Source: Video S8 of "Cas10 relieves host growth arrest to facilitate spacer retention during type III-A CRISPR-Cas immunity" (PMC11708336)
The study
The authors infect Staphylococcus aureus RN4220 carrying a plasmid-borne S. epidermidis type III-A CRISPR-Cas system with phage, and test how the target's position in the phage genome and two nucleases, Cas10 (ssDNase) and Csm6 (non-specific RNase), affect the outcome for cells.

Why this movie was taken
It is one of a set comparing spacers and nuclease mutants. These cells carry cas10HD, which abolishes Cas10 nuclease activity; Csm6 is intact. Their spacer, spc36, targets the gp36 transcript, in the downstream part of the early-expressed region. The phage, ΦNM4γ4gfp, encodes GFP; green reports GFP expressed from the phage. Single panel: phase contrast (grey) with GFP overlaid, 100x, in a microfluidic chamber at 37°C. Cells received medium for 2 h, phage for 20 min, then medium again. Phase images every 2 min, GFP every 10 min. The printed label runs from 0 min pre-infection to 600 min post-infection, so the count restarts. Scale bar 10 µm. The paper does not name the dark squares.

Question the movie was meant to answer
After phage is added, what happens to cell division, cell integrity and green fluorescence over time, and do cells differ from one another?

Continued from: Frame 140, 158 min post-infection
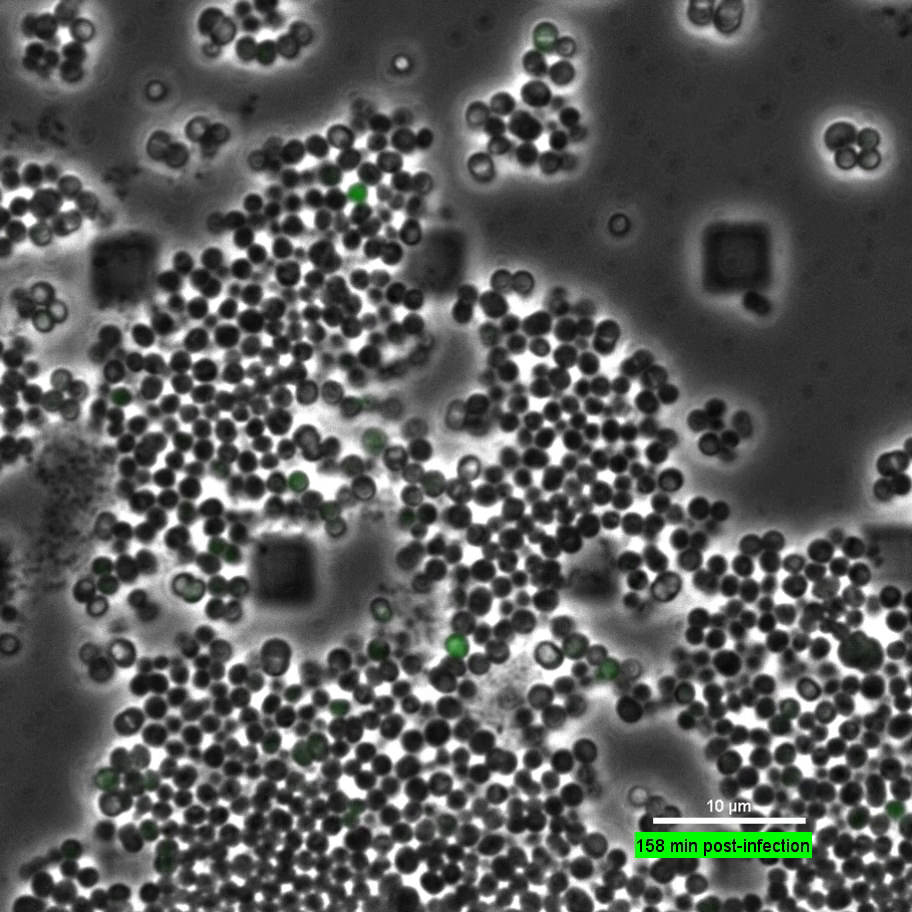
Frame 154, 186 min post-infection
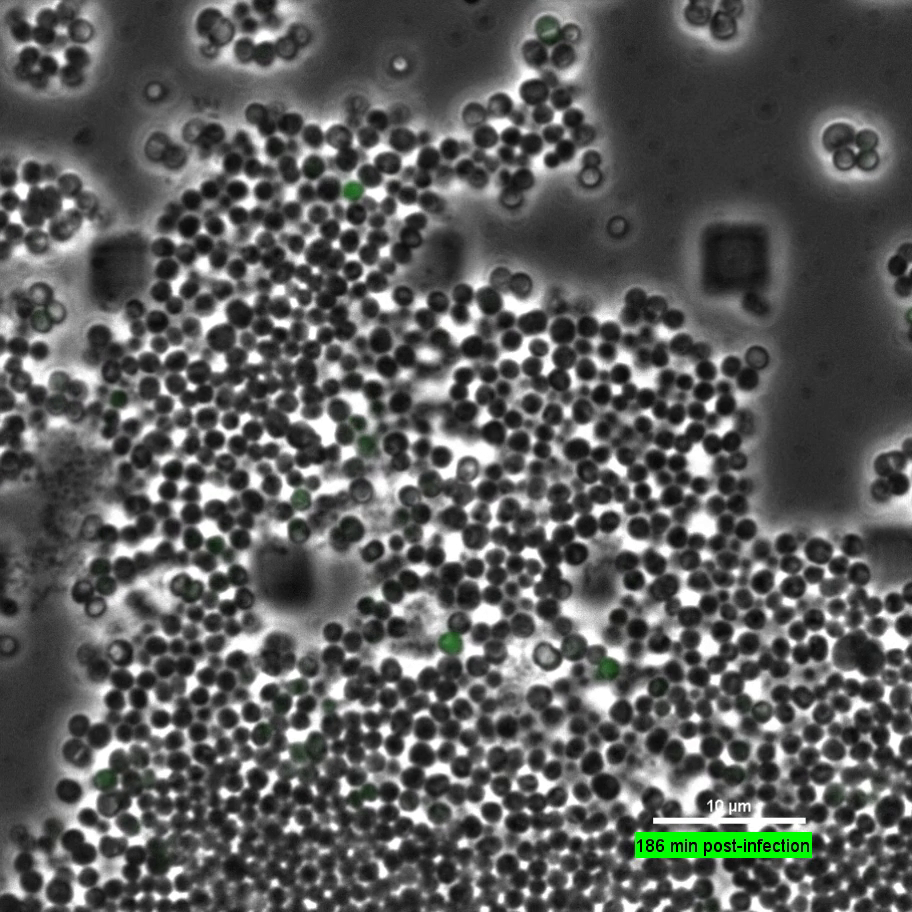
The growing lineages now take over the chamber. Over these 28 min the dark cells divide and push outward, so the upper cluster joins the main mass, gaps around the pillars close and the small group beside the central cluster is absorbed. This sustained growth shows that phage is not sweeping through these dense neighbours, probably because most contained their infection, and few phage are being released.

Recovery now includes a cell that had made phage protein. The swollen coccus in the right-hand cluster, once clearly GFP-positive, becomes a multi-lobed body as its GFP fades away, and a swollen dark coccus by the lower central pillar goes from one septum to four or more lobes by about 182 min. Both apparently grew while division was blocked and are now dividing inside the enlarged cell.

The upper-right tetrad remains four cells. The corner cluster at the top left, unchanged until about 60 min, slowly adds cells, while the small cluster beside it along the top edge barely changes although most of its cells show little or no GFP; these may have silenced phage yet stayed arrested, or were impaired beforehand. The bright cocci in the upper cluster and beside the central debris persist undivided and dim somewhat. A pale, bright-centred cell nearby keeps its outline, and no bursting is clear.

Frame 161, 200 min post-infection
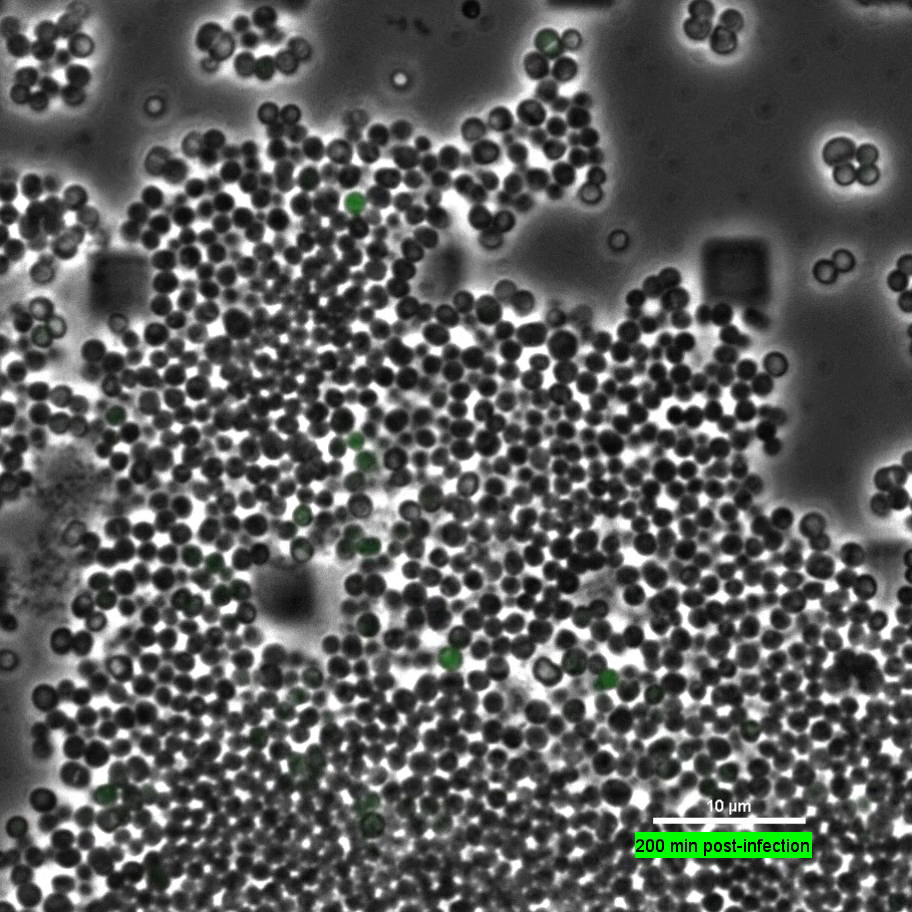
The cocci that recovered or escaped keep expanding through these 14 min, yet phage expression still starts in a few cells among them. Dark cells multiply, press closer together and close over the small pillar in the central mass, while the right-hand edge pushes out to the next pillar. In the right-hand cluster the swollen, formerly GFP-positive coccus splits into separating lobes by 200 min, so a cell that expressed phage genes is producing descendants. A new pair in the open space beyond drifted in.

Next to the central debris, one coccus becomes GFP-positive by the 190-min sample and is still positive at 200 min, while a faint neighbouring pair brightens. More than three hours after phage arrived, this is probably either infection by phage from rare lysis or renewed expression from phage DNA that persists without Cas10's DNase as Csm6 activity eases. The growing neighbours stay mostly dark, so any spread is limited.

The upper-right tetrad still has four cells, now markedly pale. The older bright cocci and the pale, bright-centred cell remain intact and undivided, so arrest continues in them without clear lysis.

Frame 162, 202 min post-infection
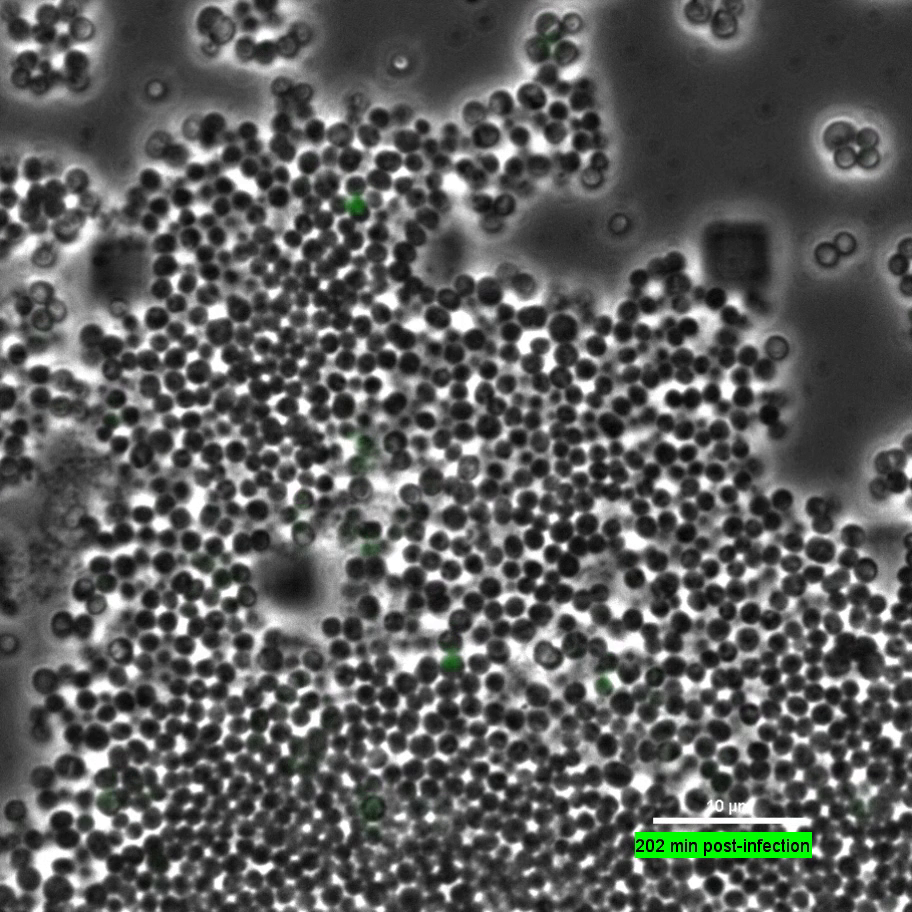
The staphylococci show no clear biological change over these 2 min, a small fraction of a generation. The growing mass stays densely packed, with no definite new division or burst cell. The whole field, pillars included, shifts slightly, so the apparent retreat of its outer edge is not cell loss.

GFP signals now fall partly beside the cocci that carried them, including the two bright ones in the lower central mass. As at 52 and 56 min, this is most simply the last GFP image laid over newer phase images, so it shows neither leakage from lysed cells nor transfer of phage to neighbours. Changes in GFP brightness here say nothing reliable about phage expression.

The upper-right tetrad still has four cells, one clearly larger than its sisters. That cell was already the largest at 10 min, so its size mainly reflects uneven division rather than growth during arrest. The pale, bright-centred cell also keeps its outline.

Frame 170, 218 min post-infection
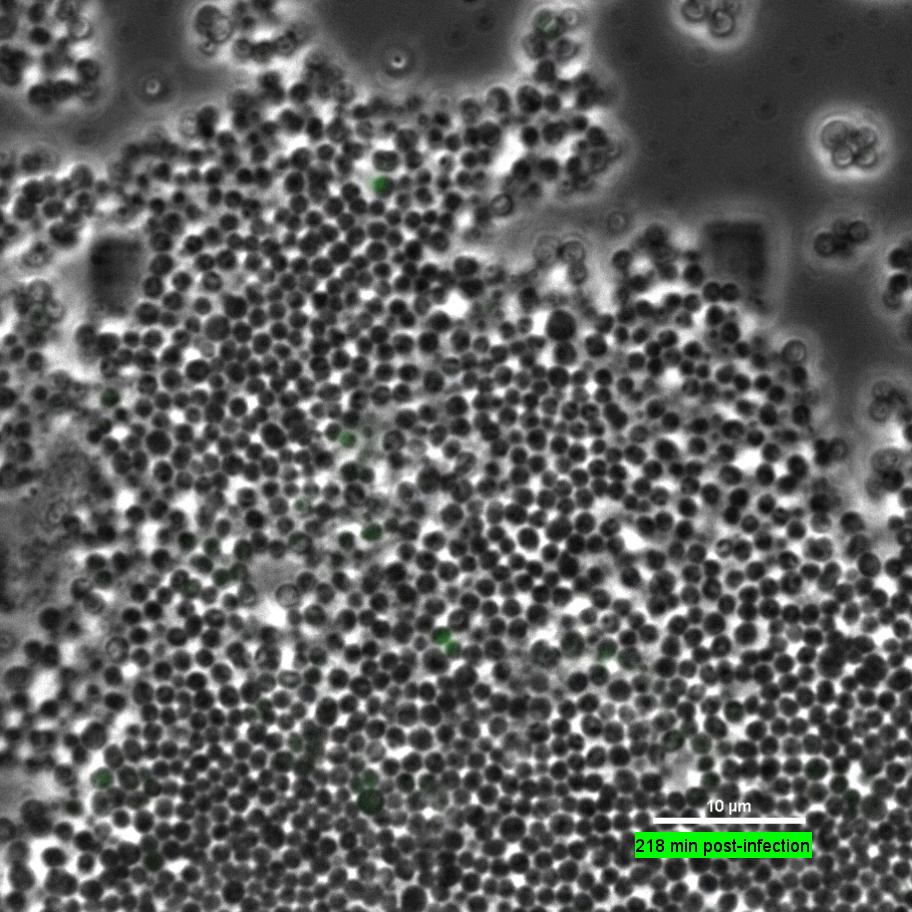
The recovered lineages keep growing at the expense of open space, and phage expression still does not spread through them. Over these 16 min dark cocci pack more tightly, and the main mass reaches the small cluster above it and advances past the right-hand pillar. In the right-hand mass the lobes of the formerly GFP-positive swollen coccus move apart as several large cells, showing that expression of phage genes need not end a lineage. The pillar in the lower central mass loses its dark appearance between 204 and 208 min as cells close in, probably because the crowded cells press against it or lift the chamber roof; a focus change may contribute.

The upper-right tetrad still has four cells, pale and beginning to blur. A dark, GFP-negative coccus at the upper margin, clearly larger than its neighbours, also stays undivided, so it may have grown while division was blocked. The pair beneath the tetrad gains cells abruptly around 212 min, more likely by drift than division.

The 210-min GFP sample again coincides with intact cocci, supporting misalignment at 202 min. GFP remains scattered and mostly weak. The pale, bright-centred cell is no longer distinct; defocus or lysis could explain this.

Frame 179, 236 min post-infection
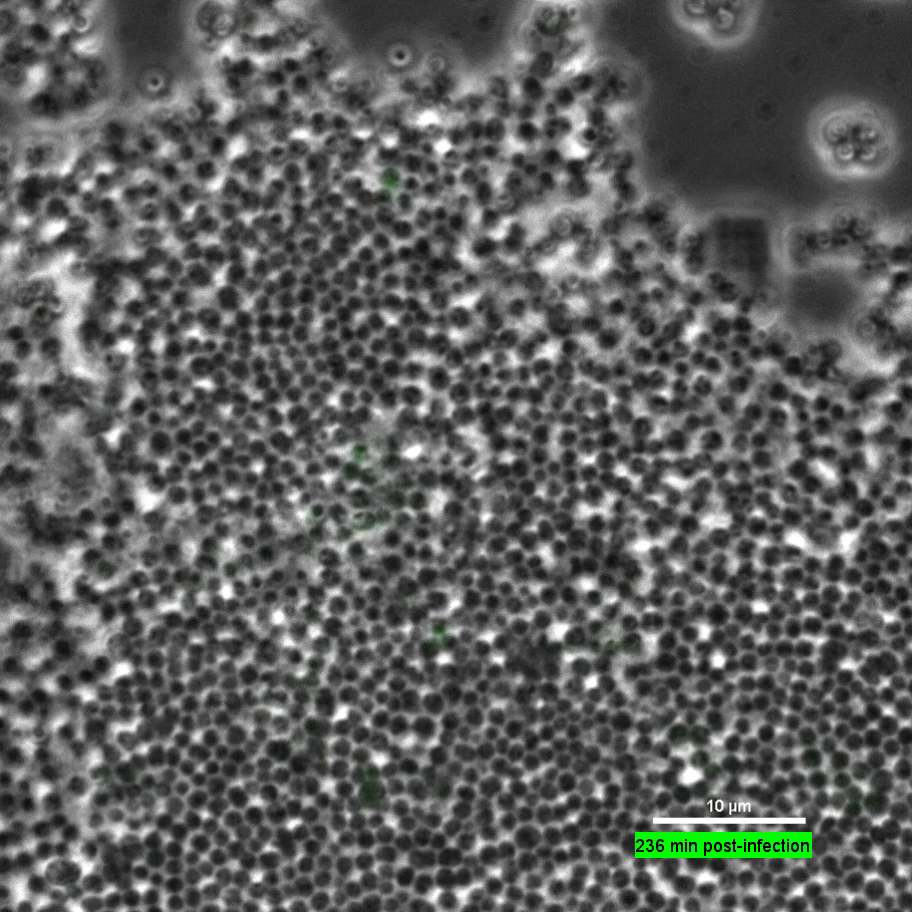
The growing lineages keep dividing and are now limited mainly by space rather than phage. Over these 18 min the main mass pushes past the right-hand pillar in an uneven advance, fastest at about 220-228 min, and encloses the last open medium there. It also fills the inlet below the upper cluster by 236 min. The left pillar loses its dark outline by about 228 min, as the lower central one did earlier, while the pillar at the sparse edge keeps its own. This supports crowded cells lifting the roof or pressing on it. Cells look smaller and blurrier, probably because they are leaving the focal plane, so their size cannot be read as physiology.

The upper-right tetrad still shows four cells, but it too is now strongly defocused, so whether their envelopes remain intact can no longer be judged. One coccus in the lower mass carries clear GFP in the 220-min sample and is much weaker by 230, and the bright coccus in the upper cluster persists. Expression does not spread, but focus makes the dimming uncertain. The large undivided coccus can no longer be followed, and no lysis is clear.

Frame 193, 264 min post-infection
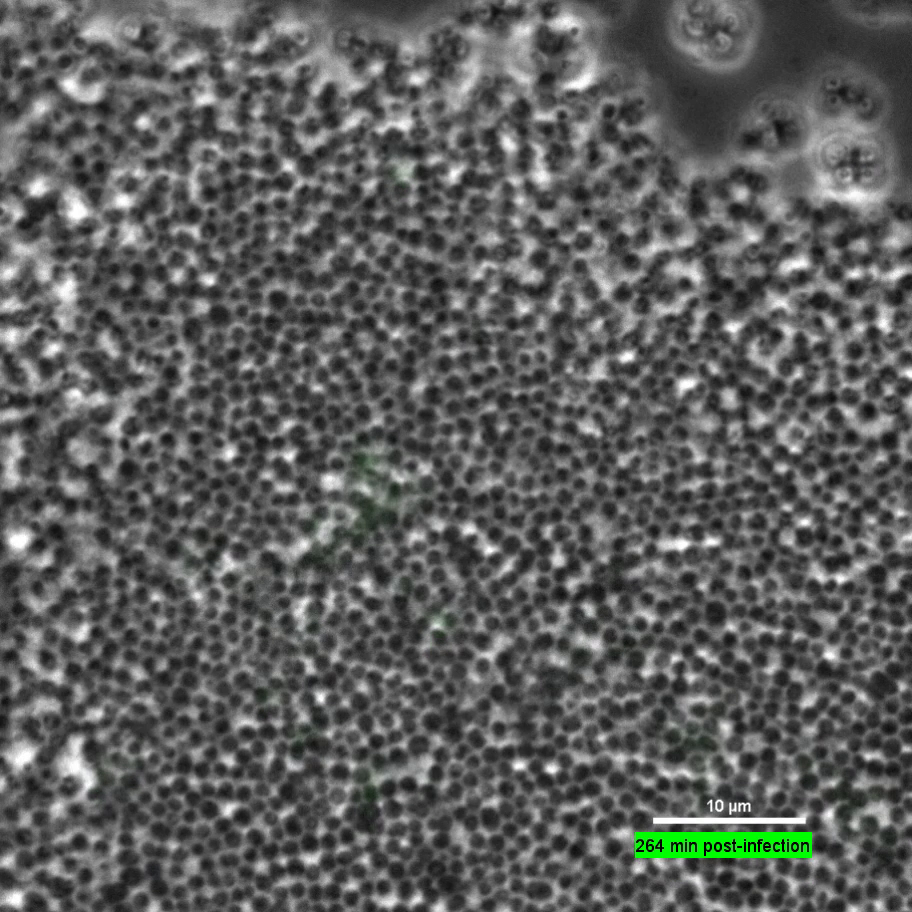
The growing lineages continue to divide despite crowding, and phage still does not halt them. Over these 28 min the main mass seals the medium pocket beside the right-hand pillar by about 246 min, pushes along both sides of the pillar and closes over it between 254 and 260 min, while the upper inlets fill too. That pillar kept its outline until cells surrounded it, which supports crowding, rather than a field-wide focus change, as the reason the pillars vanish.

The upper-right tetrad still shows a fourfold, out-of-focus outline, now shifted slightly as the mass reaches it. It has therefore added no visible cells for over four hours in medium that supports growth nearby, though whether it is still alive cannot be told. Two clusters appear beside it at about 260-264 min, too abruptly for division; they probably drifted in or broke off the edge.

The bright coccus in the upper cluster fades to near background. GFP becomes more conspicuous but diffuse around the central debris from about 250 min; this could be renewed expression in out-of-focus cells or protein trapped in debris. No bursting is visible.

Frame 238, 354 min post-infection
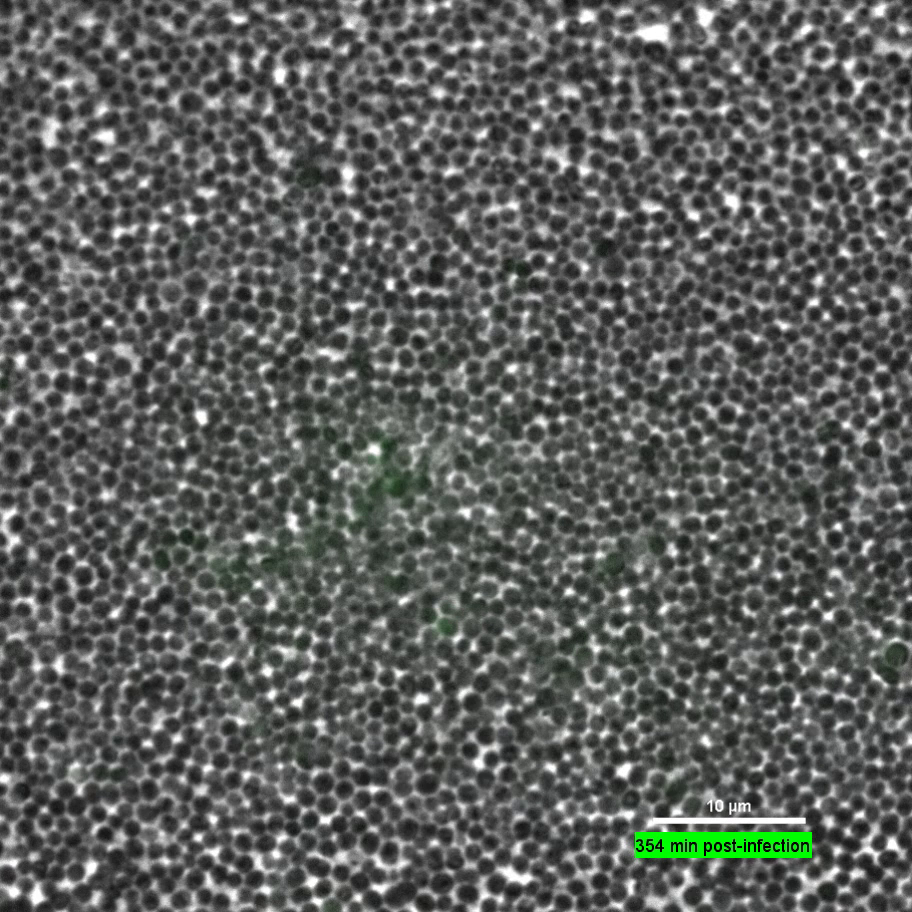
The lineages that recovered from or escaped phage now fill the whole field, so the population has been preserved even though some cells stayed arrested. The front reduces the open corner to a sliver by 294 min and closes it by about 324 min. Dark cocci then pack into a nearly continuous sheet with no lysis clearing. Further division probably pushes cells out of view, so growth can no longer be judged by area. Cells look larger and sharper after the blur at about 280 min, supporting my view that their earlier small size came from focus.

The arrested tetrad is pushed toward the edge and cannot be followed after about 294 min; its final fate is unknown.

A diffuse GFP signal rises several-fold around the central debris and its surroundings, mainly after about 300 min, while discrete positive cocci stay few; one strikingly enlarged coccus sits at the right margin, which fits continued growth with blocked division. A haze that builds as the sheet closes is probably out-of-focus light from stacked or trapped cells. Persisting phage DNA or low-level reinfection could add to it, but loss of Cas10's DNase need not be the reason, since a similar haze forms in the companion movie with active Cas10. No takeover by phage follows.

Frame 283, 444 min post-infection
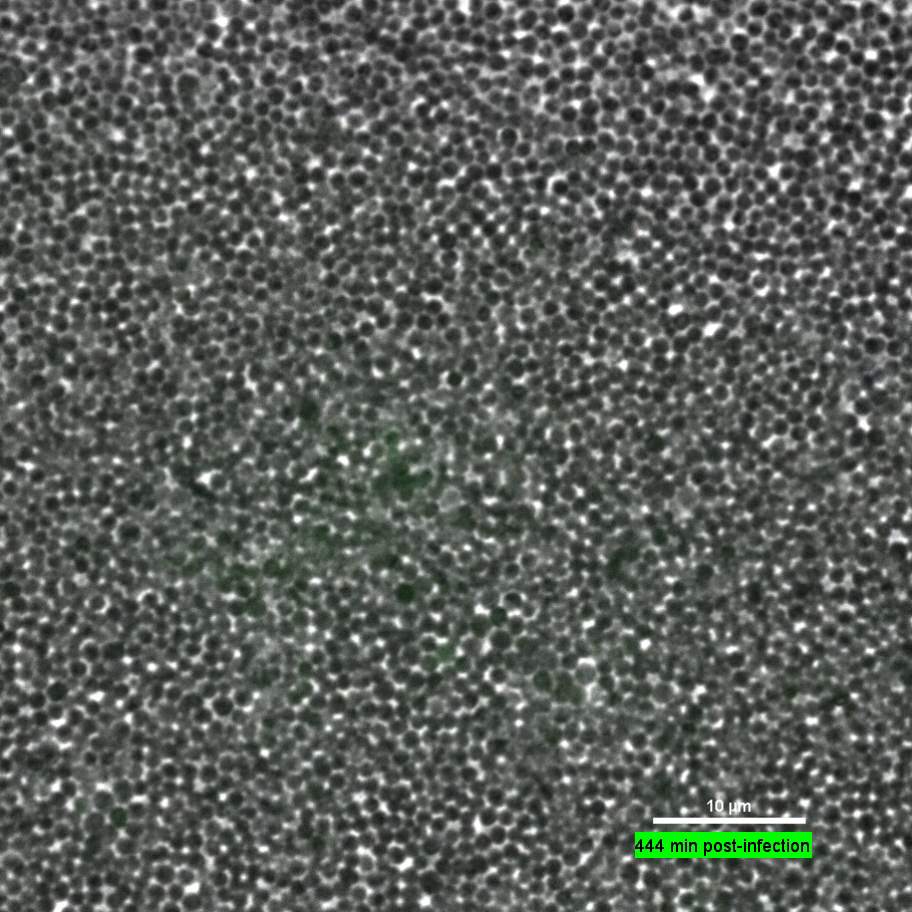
The staphylococci stay a continuous, intact population, and their growth is now probably limited by crowding and perhaps nutrient supply. Until about 400 min the cocci still rearrange and close remaining gaps, as expected if division keeps pushing neighbours aside. From about 414 min many cells and gaps hold nearly the same positions, so the sheet seems to be jamming; fewer divisions or escape of daughters out of the focal plane could both explain this. Because growing neighbours now slow too, a static cell can no longer be attributed to Csm6.

The diffuse GFP signal strengthens and broadens from the central debris over much of the centre and lower field, levelling off near 430-440 min, while the brightest discrete cocci lose about a third of their contrast against it. This is not an expanding focus of infected cells: individual cocci do not light up in succession. Light from GFP-bearing or autofluorescent cells stacked out of focus explains it best, with stable GFP persisting in old positive cells. The enlarged coccus at the right margin blurs out of focus by about 370 min. A pale, bright-rimmed cell in the lower mass may have lost its contents, but no burst or spreading lysis is visible.

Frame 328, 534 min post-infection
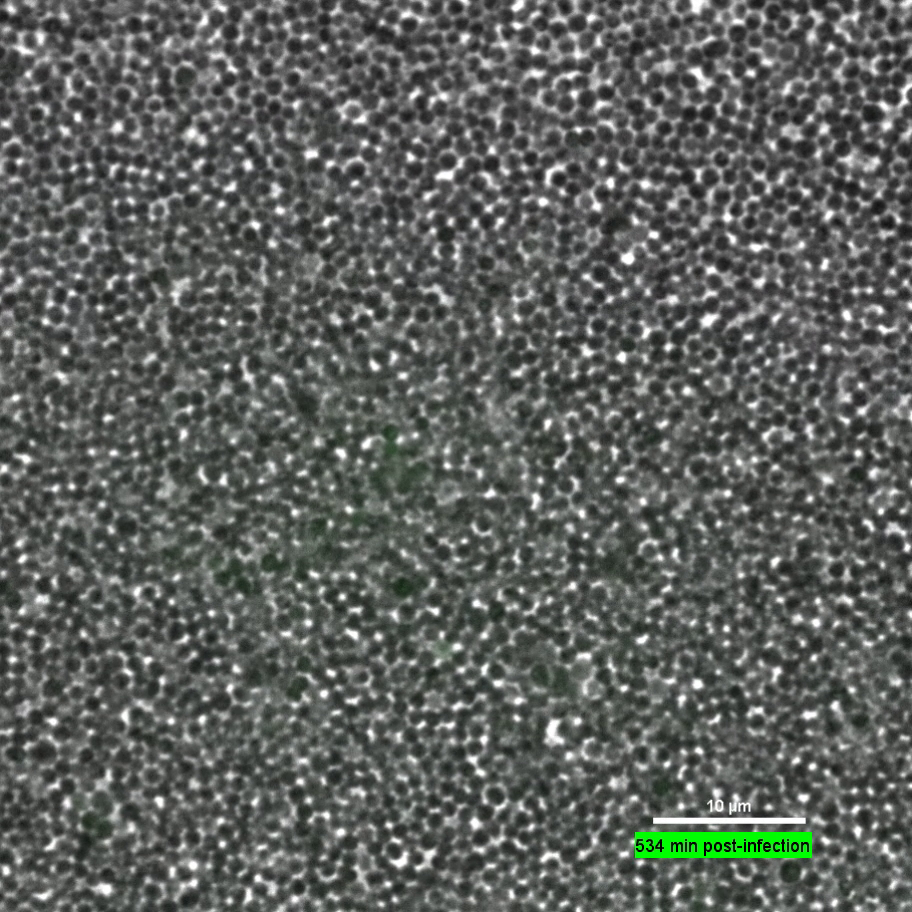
The staphylococci stay a jammed, largely intact sheet, and phage-encoded GFP now declines rather than merely persisting. The diffuse signal falls by about a quarter over 90 min, about three generation times of the fastest lineages, and some scattered cocci fade, yet what remains lies in nearly the same places and the patch at the central debris changes little. That pattern best fits old, stable GFP being slowly lost in cells making little more, and it gives no support to continuing phage expression, although starvation could also reduce synthesis, and bleaching or focus could dim the signal.

Many cells and gaps in the upper right also barely move, while small gaps nearby open, close and change shape. Growth has therefore probably slowed but not necessarily stopped, since daughters could leave the focal plane.

The pale cell in the lower mass remains as a pale patch, and a bright gap opens below it between about 484 and 496 min. Loss of a single cell or local rearrangement could explain that gap; no lysis spreads from it.

